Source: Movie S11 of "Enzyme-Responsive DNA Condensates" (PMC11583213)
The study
The authors build cell-free, membrane-less droplets from four-armed DNA nanostars that link through sticky ends into a porous network. Each nanostar can carry an anchor strand, a binding site for added nucleic-acid strands that serve as substrates for enzymes. They film how such strands, and then enzymes, behave in the condensates.

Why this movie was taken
It covers the step in which two substrates are added to preformed condensates, before any stopper strand or enzyme. Both can bind the anchor strand. One is a 25 nt uracil-containing DNA strand (Atto 488, cyan); the other is a 40 nt RNA strand (Atto 647, magenta). The panels show one condensate and appear to be, left to right: bright-field, cyan channel, magenta channel, merge of the two, and merge with bright-field. Epifluorescence imaging; experiments in the paper were run at 30 °C. The printed clock runs from 0 to 50 min over 51 frames, so about 1 min apart. Scale bar 10 µm.

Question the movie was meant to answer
Where is each of the two strands in the condensate, and does its distribution change over time?

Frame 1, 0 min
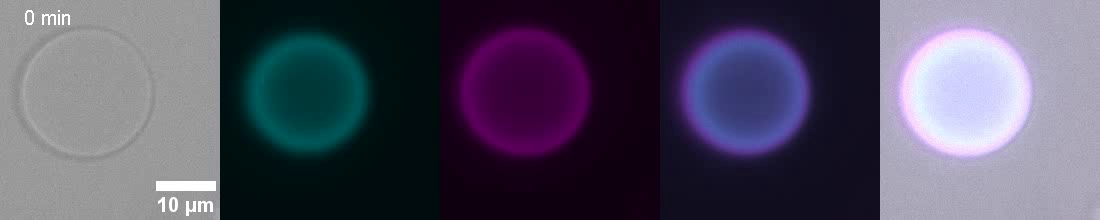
The system is a cell-free droplet of four-armed DNA nanostars, whose sticky ends pair into a porous network without a membrane. Its smooth, circular outline, about 22 µm across, fits a droplet that rounded up while warm and fluid. How fluid it is now is uncertain: networks of four-armed nanostars can gel on cooling (PMC6295875), and one condensate in a companion movie of this study stays slightly oval for two hours. Anchor strands on the nanostars make the network a binding matrix. An added strand diffuses in through the pores, is caught by free anchors, and moves deeper mainly as outer sites fill. The 25 nt uracil-DNA and the 40 nt RNA draw on the same anchors, so the movie tests how two future enzyme substrates share the droplet.

Both strands have already been captured at the first time point, so the clock probably starts some time after addition. Each is concentrated well above the surrounding solution and richest toward the periphery, but they are not fully mixed. RNA reaches the droplet's outer edge, while the DNA band ends slightly inside it, leaving an RNA-rich rim all the way round. Perhaps the shorter DNA penetrates faster, or RNA displaces it from the outermost anchors; one frame cannot decide, and a colour-dependent focus difference could contribute. The dimmer centre suggests incomplete filling, though out-of-focus epifluorescence prevents measuring how much of either strand is there.

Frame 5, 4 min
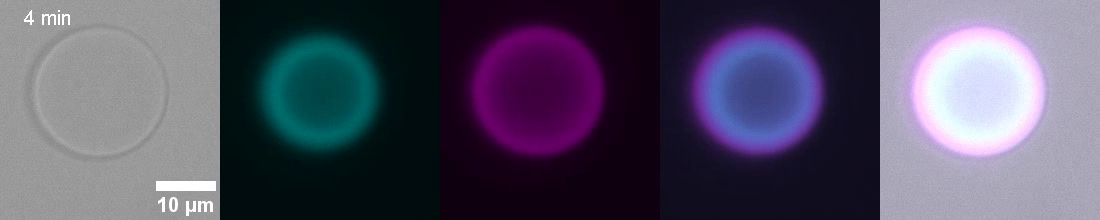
The two strands are separating into concentric shells as RNA takes over the outermost anchors and DNA is bound further in. Over these four minutes the outer edge of the DNA band retreats by roughly half a micrometre and the band brightens, while RNA stays at the droplet edge and also brightens, so the RNA-rich rim widens steadily. The bright-field outline keeps its size, so the network is not shrinking: its occupants are changing.

This favours displacement over simply faster DNA entry, which would not clear DNA from sites it already held. Probably RNA pairs more strongly with the anchor and replaces DNA by strand exchange; released DNA, perhaps joined by more from solution, is then recaptured by free anchors deeper inside. Free strands would cross this distance in seconds, so binding and exchange probably set the slow pace. A fixed focus offset cannot explain a growing gap, though focus drift could contribute. The centre remains dimmer in both strands.

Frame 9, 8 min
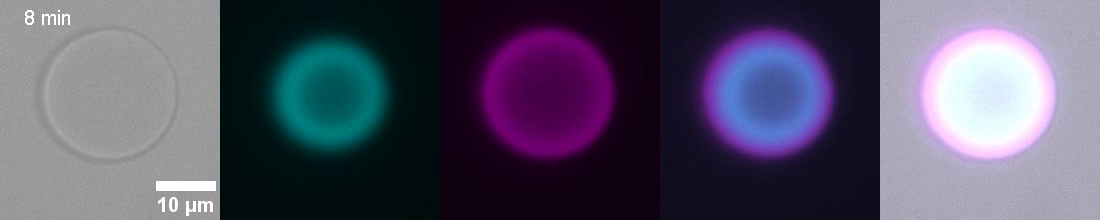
The DNA band is now moving inward as a whole, with RNA taking anchors behind it and DNA claiming free ones ahead. Its outer edge retreats by about 0.4 µm, slightly slower than before. Its inner edge also advances, narrowing the dim core from about 11 to 9 µm across, while the droplet outline stays constant. RNA remains richest at the droplet edge, and its zone thickens inward.

DNA's signal summed over the whole droplet rises by nearly a fifth, and so does RNA's, so fresh strands of both kinds are still arriving from solution. DNA must therefore be crossing the RNA-rich rim to reach free anchors. DNA displaced at the outer edge probably rebinds just ahead as well, but the inner advance does not prove it: in a companion movie of this study, DNA added without RNA also fills its droplet from the outside in. What DNA alone does not do there is lose signal at the margin, so the trailing edge is the better sign of RNA's action. The dim core is then probably where most anchors are still free, its residual signal partly out-of-focus light from the shells above and below. The gradual, even movement from all sides fits progressive binding and exchange rather than flow or rearrangement of the network.

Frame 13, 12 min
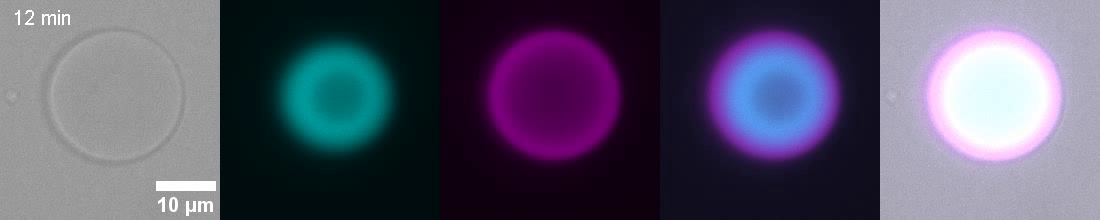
RNA continues to push the DNA shell toward the droplet centre, and DNA's inner front is now moving faster than its trailing edge. The DNA-poor core shrinks from about 9 to 7.5 µm across, so that front advances almost 1 µm, while the outer edge of the band retreats by about a third of a micrometre. The droplet outline stays the same size, and RNA brightens by about a tenth as its rim thickens slightly.

Geometry probably explains part of the difference: inner shells hold fewer anchors, so DNA from a thin outer layer can occupy a thicker layer further in. Fresh DNA explains more, since the signal summed over the droplet rises by about 15%, which redistribution alone would not give. A stable front of this kind needs DNA to be captured strongly where anchors are free yet lose to RNA where both compete. In related DNA condensates a longer strand does displace a shorter one from a shared binding site in this way, while the reverse does not happen (PMC9523701). The core brightens too, probably partly from DNA shells closing in above and below it, so this cannot be read as binding at the centre itself.

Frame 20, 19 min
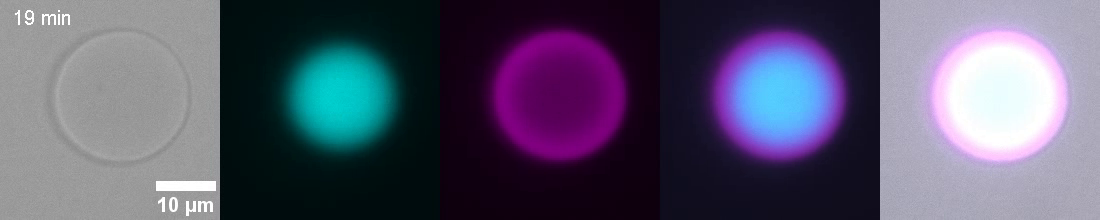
DNA has now filled the droplet's core, turning its hollow shell into a solid inner ball surrounded by RNA. The DNA-poor core shrinks from about 7.5 µm across to roughly 4 µm by 17 min, then disappears by 19 min. This inward front speeds up to more than twice its earlier pace, as expected when a supply of DNA saturates ever smaller shells with fewer anchors. The final profile, brightest centrally and fading outward, fits a filled sphere and supports binding at the centre more strongly than the earlier brightening did.

RNA keeps clearing the border meanwhile: DNA's outer edge retreats by another 0.4 µm, though at only about 0.06 µm per minute, half the pace of the first minutes. Yet DNA's signal summed over the whole droplet rises by about a fifth. Displaced DNA alone therefore cannot readily account for the filling; more strands must be entering from solution through the RNA shell. RNA stays richest at the rim, presumably because it must exchange with bound DNA to advance. With few free anchors left ahead, further displacement should now push DNA outward to escape, a prediction later frames can test.

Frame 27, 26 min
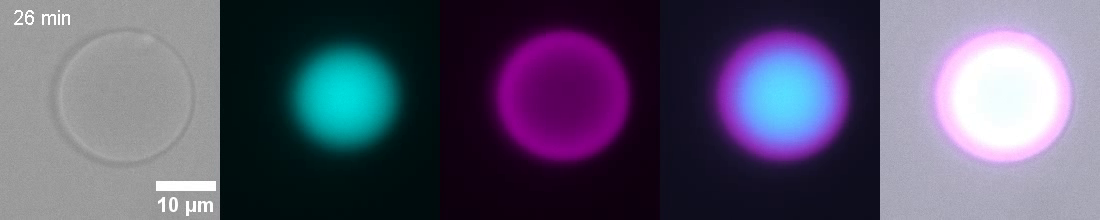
The DNA finishes concentrating in the droplet's core and RNA's slow exchange at the border takes over as the main change. The DNA centre brightens by about 8%, almost all within the first two to three minutes, and then levels off. The DNA ball's edge draws in by about 0.2 µm, its profile becomes more sharply peaked, and RNA gains about 7% as its zone thickens. The droplet outline keeps its size.

If a uniformly filled ball simply shrank, its centre should not brighten, because the light path through it would shorten. The early gain therefore suggests that DNA, either displaced from outside or newly arrived, is still finding the last anchors deep inside.

The levelling fits anchors approaching saturation, so exchange with bound DNA increasingly limits RNA's advance, now about 0.03 µm per minute. The predicted escape of DNA is perhaps just beginning: its summed signal stops rising a few minutes after the core fills and then slips by about 2%, with the loss near the border rather than at the centre. So small a fall alone could also be bleaching.

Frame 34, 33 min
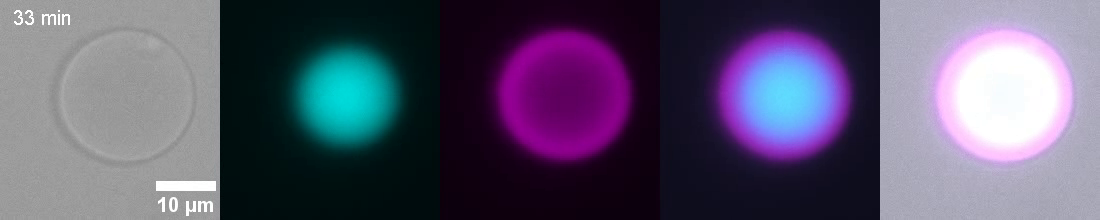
RNA goes on replacing DNA at the border of a filled core, slowly but without stopping. The DNA ball's edge draws in by about 0.2 µm in seven minutes, the same pace as in the previous seven. DNA's signal summed over the droplet falls by about 5% while RNA's rises by about 6%. The exchange is local: DNA dims and RNA brightens in the border zone, while DNA's central signal stays level and the droplet keeps its size.

This is what escape of displaced DNA predicts. With the core saturated there is nowhere further in to rebind, so DNA freed by RNA probably diffuses out through the RNA shell and is lost in the much larger surrounding volume, too dilute to see there. In related DNA condensates, strands displaced by longer ones are released back into solution (PMC9523701). Bleaching would dim the centre as well, and it does not. The level centre also fits a core that RNA's front has not yet reached.

The front is far slower than at the start although smaller shells hold fewer anchors, probably because RNA must now replace bound DNA in a filled core and work through a thicker shell. RNA is still arriving steadily, so free RNA has not run out.

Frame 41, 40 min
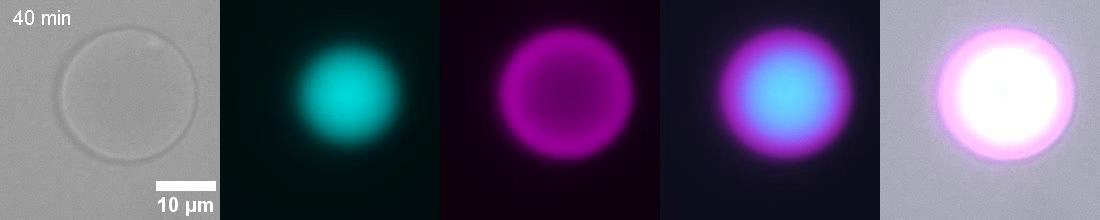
RNA keeps advancing into the DNA core at an unchanged, slow pace. The border moves in by a further 0.2 µm or so, DNA's summed signal falls by about 6% and RNA's rises by about 6%, while the droplet keeps its size. Both trends continue those of the previous interval, so the core-shell arrangement is drifting rather than holding still. DNA's central signal slips by only 1 to 2%, so the loss is still mainly at the border.

The steady gain of RNA argues that free RNA is still available. The front probably moves slowly because each step needs RNA to cross a thickening shell and exchange with bound DNA, and because displaced DNA must find its way out. The movie cannot separate these.

The zones stay distinct while the border moves, which is itself informative. If strands hopped freely between anchors, or nanostars carried them about, the two would blend. In related condensates, strands bound by as few as 14 nt do not detach thermally during an experiment (PMC9523701). Binding here is therefore probably long-lived and network mixing slow, although epifluorescence blur could hide local mixing at the border.

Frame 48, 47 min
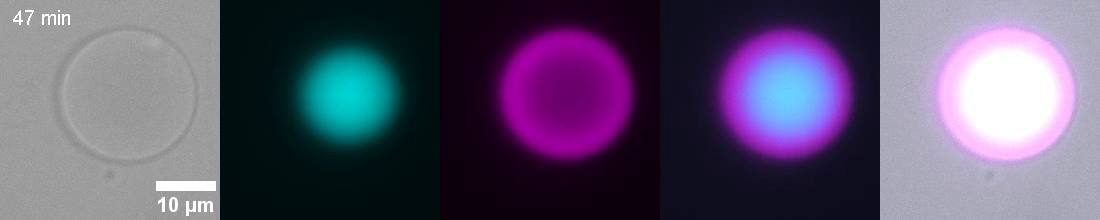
RNA is still winning anchors from DNA, so the droplet has not reached a plateau. The border draws in by another 0.2 µm, DNA's summed signal falls by about 7%, and RNA's rises by about 6%, with the droplet's size unchanged. DNA's central signal now slips too, by about 3%. A shrinking ball would dim this way because the column of DNA above and below its middle shortens; a little bleaching could add to it.

The arrangement is therefore a transient stage of a competition, not an end state. If RNA binds the shared anchors more strongly, nothing protects the DNA at the centre except the time RNA takes to get there. In related condensates with competing strands, the system moves toward the longest strand occupying every site unless a stop strand removes the free competitors (PMC9523701). The two shells record how far RNA has come so far. RNA's weaker central signal could come largely from the shell above and below, so it does not show how much RNA shares the core.

For the later experiments, an enzyme entering from solution would meet RNA first and reach most of the DNA only deeper inside, and how deep would depend on when the exchange is halted.

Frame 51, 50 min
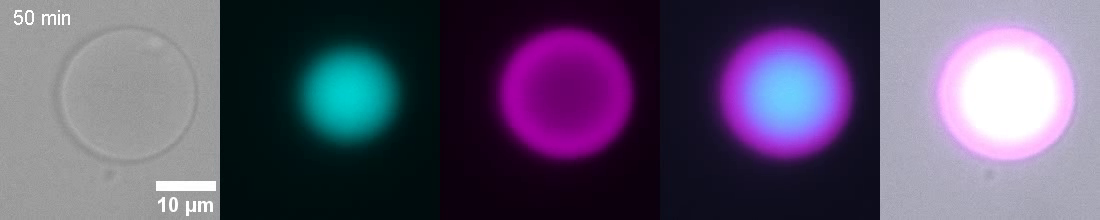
RNA continues to take anchors at the border in these last three minutes, by an amount that is small only because the interval is short. The border draws in by about 0.1 µm, DNA's summed signal falls by about 3%, RNA's rises by a percent or two, and the droplet keeps its size. This is the same pace as over the preceding half hour, so the movie ends with the exchange still running.

The two strands end sorted by depth within one network that stays round. The DNA edge has moved from about 10 to 7.3 µm from the centre, and the DNA signal has lost about a fifth from its maximum near 20 min. Two phases fit together. While inner anchors were free, DNA entered faster than it was displaced and filled the core within about 20 min. Once they were full, RNA could gain only at DNA's expense, and displaced DNA left the droplet. The displacement itself remains an inference; removing free RNA at this point should stop the border, and adding more should speed it. How sharply the zones separate in three dimensions also stays open in epifluorescence.

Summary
DNA nanostars pair through sticky ends into a round, porous droplet whose anchor strands capture DNA and RNA entering from solution. Both strands are already bound and richest peripherally at 0 min, with a thin RNA-rich rim outside the DNA. By 8 min the DNA's outer edge has retreated about 0.9 µm while its inner front advances and its signal rises, so RNA is probably displacing DNA from outer anchors while DNA, much of it fresh from solution, binds deeper. DNA fills the core by about 19 min, and its central signal levels off by about 22 min, with its total roughly doubled.

The exchange then slows but does not stop. From 19 to 50 min the DNA edge moves inward at a steady 0.03 µm per minute, about 1 µm in all, DNA's summed signal falls by about a fifth and RNA's rises by nearly a third. Displaced DNA is probably leaving the droplet. The outline stays nearly constant, so the strands change within the network rather than the droplet shrinking.

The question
The DNA ends in the droplet's interior and the RNA is richest in the outer zone, and this distribution changes throughout the movie. At 0 min both form largely overlapping peripheral shells; at 8 min DNA is a hollow shell inside an RNA rim; by 19 min DNA fills the core. From then to 50 min the core-shell arrangement persists, but the DNA core keeps shrinking, from about 8.3 to 7.3 µm in radius, as the RNA zone thickens. The movie answers the question clearly for relative position and timing, but only partly for composition: epifluorescence adds light from above and below, so it cannot show how much RNA shares the core or how sharp the border is. It does not establish the mechanism.

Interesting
First, DNA leaves outer anchors while its inner front advances. This fits a displacement wave, with the longer RNA outcompeting DNA for each anchor, as longer strands do in related condensates (PMC9523701). In a companion movie, DNA added without RNA fills its droplet to the edge and does not leave over two hours. I am confident of the movement and fairly confident of the cause. Swapping the strands' lengths, or weakening RNA's anchor-binding sequence, would test it.

Second, DNA's summed signal rises by about a fifth between 12 and 19 min while RNA already holds the rim. New DNA probably crosses the RNA-occupied shell, making that shell a permeable layer rather than a barrier. Confidence is fairly high, since redistribution alone should not raise the total. Replacing external DNA with a differently labelled copy, imaged confocally, would separate new from recaptured strands.

Third, the two zones stay distinct for 30 min while their border keeps creeping inward. Binding is probably long-lived and nanostar mixing slow, so the pattern is a moving stage on the way to RNA occupying more of the droplet, not a resting state. In another companion movie, apparently after a stopper strand was added, such a border moves by less than 0.1 µm in an hour and both signals fall by only a few percent, which suggests free RNA drives the movement and that bleaching is minor. Confidence is high for the drift, moderate for its cause. Watching for several hours, with and without free RNA removed, would show whether DNA is eventually cleared.

